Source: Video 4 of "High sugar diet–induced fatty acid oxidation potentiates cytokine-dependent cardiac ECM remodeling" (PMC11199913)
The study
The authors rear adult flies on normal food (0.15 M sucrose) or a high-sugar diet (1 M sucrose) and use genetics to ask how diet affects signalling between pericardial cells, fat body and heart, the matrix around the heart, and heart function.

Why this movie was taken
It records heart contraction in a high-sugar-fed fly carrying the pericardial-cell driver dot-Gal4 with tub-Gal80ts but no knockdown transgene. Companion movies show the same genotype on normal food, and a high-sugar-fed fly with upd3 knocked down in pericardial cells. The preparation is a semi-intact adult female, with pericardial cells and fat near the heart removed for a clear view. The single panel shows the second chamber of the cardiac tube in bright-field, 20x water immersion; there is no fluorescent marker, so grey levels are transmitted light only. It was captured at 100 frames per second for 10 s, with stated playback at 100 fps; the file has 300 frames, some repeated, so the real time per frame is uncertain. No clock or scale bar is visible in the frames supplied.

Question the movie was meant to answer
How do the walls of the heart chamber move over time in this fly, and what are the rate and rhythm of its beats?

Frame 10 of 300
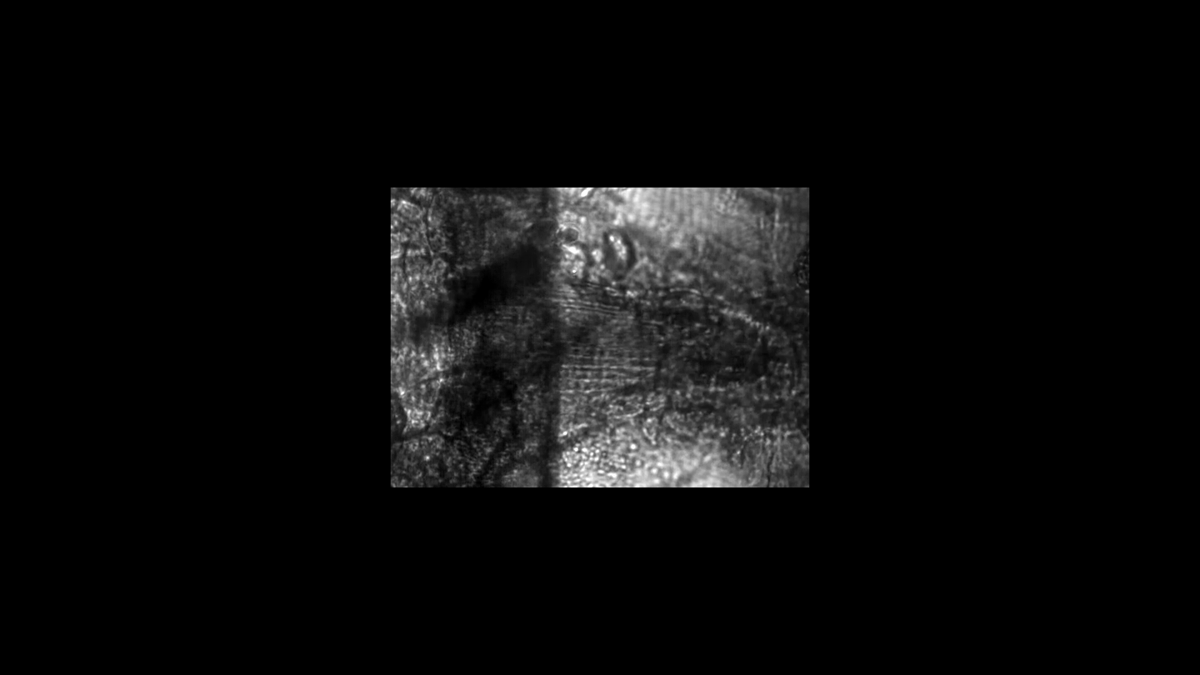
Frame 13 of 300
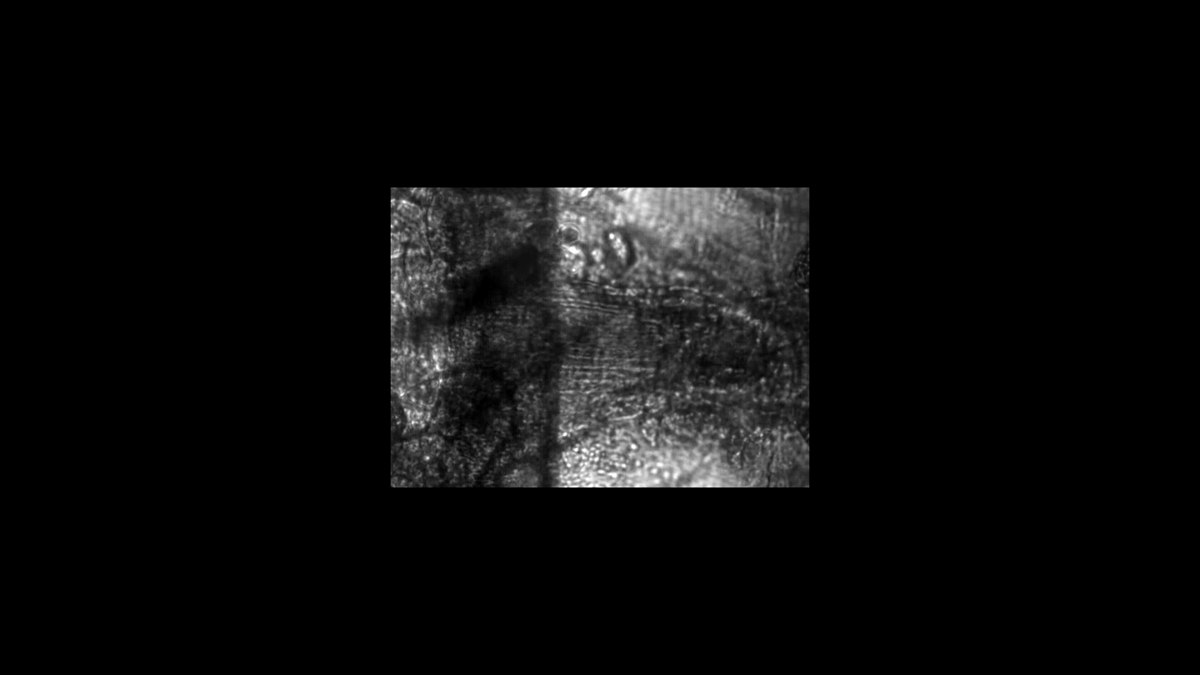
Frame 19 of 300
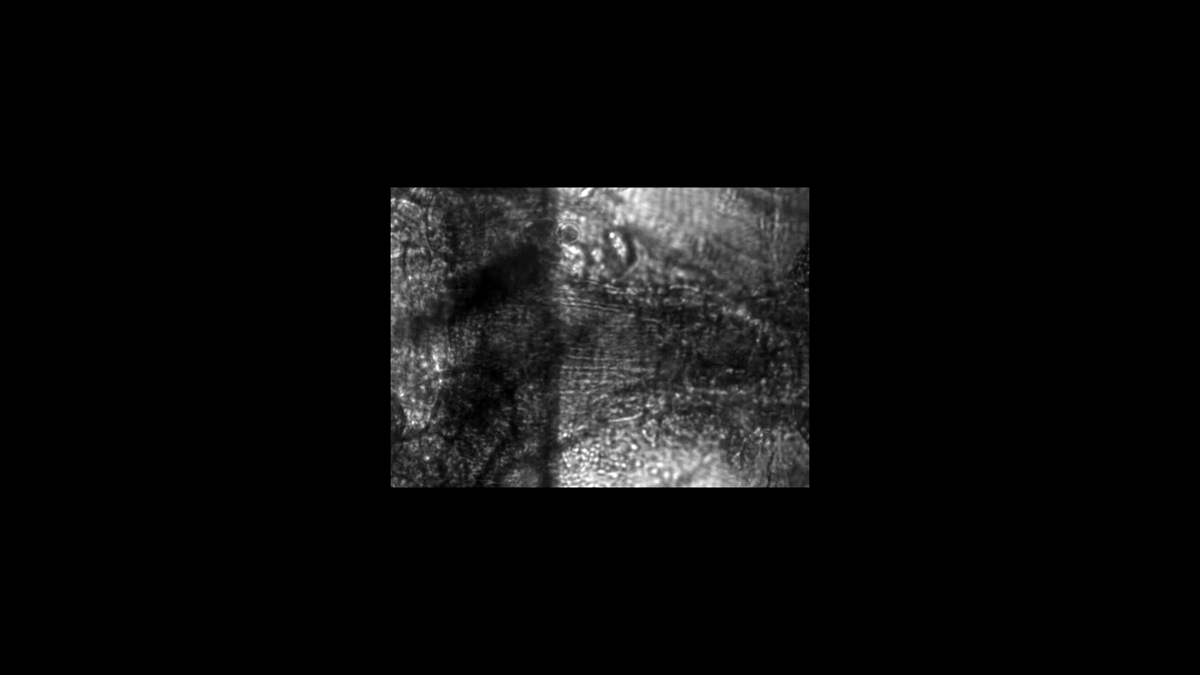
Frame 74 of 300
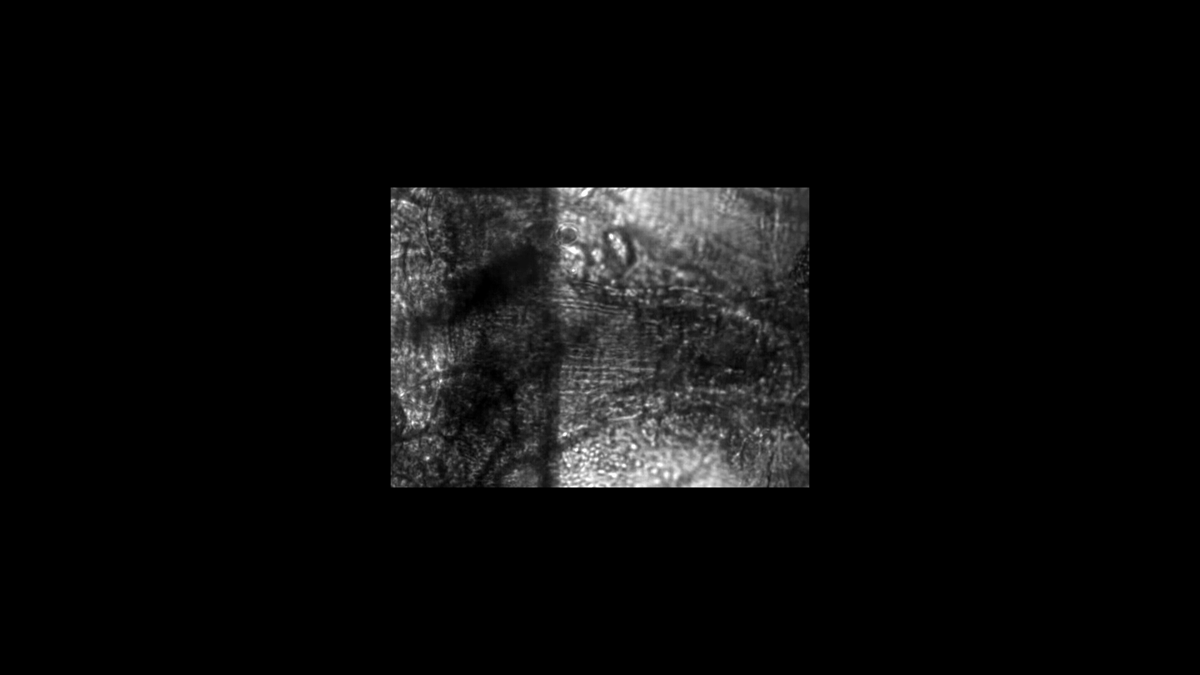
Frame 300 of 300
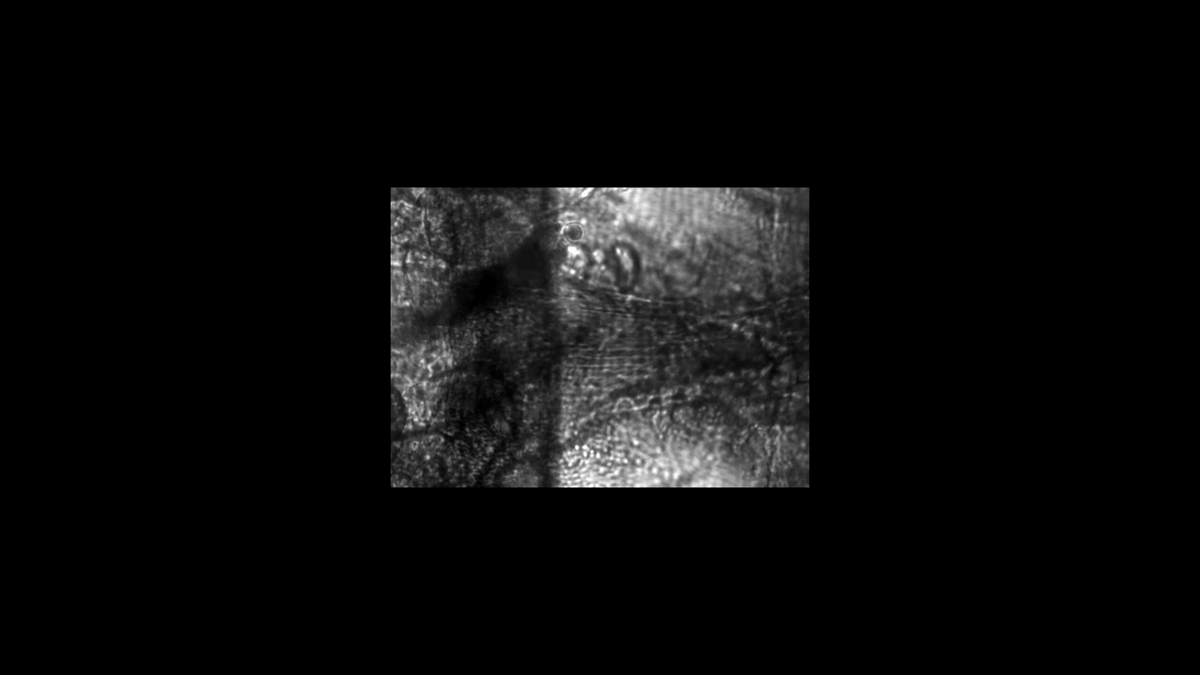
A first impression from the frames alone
Each of the four early beats reverses the order of movement along the heart. In the 16 ordinary beats, tissue beyond the wide end moves before or together with the tapered end. In the early beats near frames 46, 157, 197 and 294 it moves afterwards. Early timing and reversed order occur together in 4 of 4 cases. Flies are known to alternate anterograde and retrograde beats, but usually as runs of beats in one direction, and here each reversal is a single beat. The tapered side, or a segment beyond it, may hold a second excitable site that fires once (inference). Motion is only a proxy for activation, and the tube could simply be tugged from outside.

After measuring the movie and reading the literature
Some early fly heartbeats run backwards along the chamber
In one sugar-fed fly, three of the four premature heartbeats began moving at the opposite end of the filmed chamber from most usual beats (the fourth could not be scored), and this was not seen in the five other movies opened.

Motion alone cannot show where excitation starts, and calcium or voltage was not recorded, so cause is untested. What can be counted is this: in one high-sugar fly, 3 of 4 early beats move first at the opposite end of the chamber from the usual beats. The fourth cannot be scored, and 0 of 5 other movies repeat it.

A fly heart is a tube that can beat in either direction, and intact flies switch direction in epochs. I divided the image into bands and scored how far each had moved from its resting toward its contracted picture. In 16 ordinary beats the tapered-minus-left lag is -0.18 to +0.38 frame, so they are weakly left-first or together; four are slightly negative. In early beats 46, 157 and 294 it is -0.96, -0.67 and -0.70. A second measure at four thresholds gives no overlap. The lag is near one frame, some 30-40 ms.

The main trap is that the tapered side relaxes last, giving it a head start in an early beat. I tested this by building synthetic early beats from real relaxations and real ordinary upstrokes. Their lag never falls below -0.28, while the real ones lie at -0.69 to -1.20. Early contractions are about full-sized, and I found no splice.

Some measurements go against a clean story. Beat 197 recontracts before the tapered side relaxes, and then relaxes in the ordinary order. Relaxation in 46 and 157 becomes level, not reversed. The mid-chamber often lags both ends in ordinary beats. The next beat comes 17.7-18.7 frames later, close to but partly above the ordinary 16.4-18.1, so a reset is suggested, not shown.

V2's two early beats keep their ordinary order and V5's one lies in its ordinary range. V7, the same genotype and diet, has left-first re-contractions in three of six windows and no clear reversal. V3 and V8 have no clear early beats. Nothing ties reversal to diet.

I favour early excitation from the tapered side or beyond. A pacemaker, an echo in late-relaxing muscle, a nerve effect and a pull from outside the frame remain open.

The paper measures irregularity and per-fly intervals; one-line M-modes cannot show direction. Direction reversal is known in flies. What remains new is single reversed premature beats: three events, one animal, a new case of a known kind.

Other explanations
1. Uneven residual contraction giving the tapered side a head start (about 7%). The right is indeed more contracted before 46 (0.20-0.36 versus about 0.12). Tested in a check and it fails to reproduce the lag; trough-relative thresholds also keep the order. A changed contraction speed in a partly recovered left side is not excluded by this test.

2. Pulling by a neighbouring segment or body muscle (about 18%). Against: full-sized contraction. For: bright-field motion is not activation, and the end beyond the frame is unseen. Not testable here.

3. Echo, re-entry or after-depolarisation in the late-relaxing tapered side. This is a subtype of the favoured reading and cannot be separated from a pacemaker. Couplings of 7.9, 8.6 and 9.7 frames soon after a beat would fit it.

4. Splice, repeated frame or focus artefact (under 5%). No jump or repeated frame at the events; the lag compares regions within the same frames.

The remainder is unassigned.

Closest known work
Nearest, opened: PMC5362267 (passages read), Klassen 2017, intact flies filmed at high speed, beats segmented into anterograde and retrograde epochs with periodic reversal. Same: direction read from wall motion. Differs: epochs in healthy flies. What is left as new: single premature beats (3 of 4) with reversed order inside a run of ordinary beats, in one dissected heart.

PMC12965717 (passages read): high-fat diet arrhythmia through posterior cardiac neurons; reviews retrograde and anterograde control, citing Dulcis and Levine. No per-beat direction in the passages read.

PMC8623483 (passages read): review that mentions asynchronous contraction waves in myotonic dystrophy flies. PMC6908436 (not opened, abstract opening only): that study.

PMC3542070 (not opened, opening only): high-sugar cardiomyopathy. PMC2944847 (not opened, opening only): mosquito heart alternates direction.

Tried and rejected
"Four of four" was rejected: 197 is unscorable. A diet-linked or general claim was rejected: 0 of 5 other movies. Raw frame-difference timing was not trusted alone, because early beats overlap the previous relaxation. The first crop was wrong and redone. Fixed thresholds could favour the still-contracted right side, so trough-relative thresholds and the synthetic head-start test were added. The relaxation output for 197 in a check simply repeats that of 191, because the two are fused. Full reversal of relaxation was rejected; it only becomes level. Ends were not named anterior or posterior, as frames carry no label; V8's ordinary beats are right-first in the image.

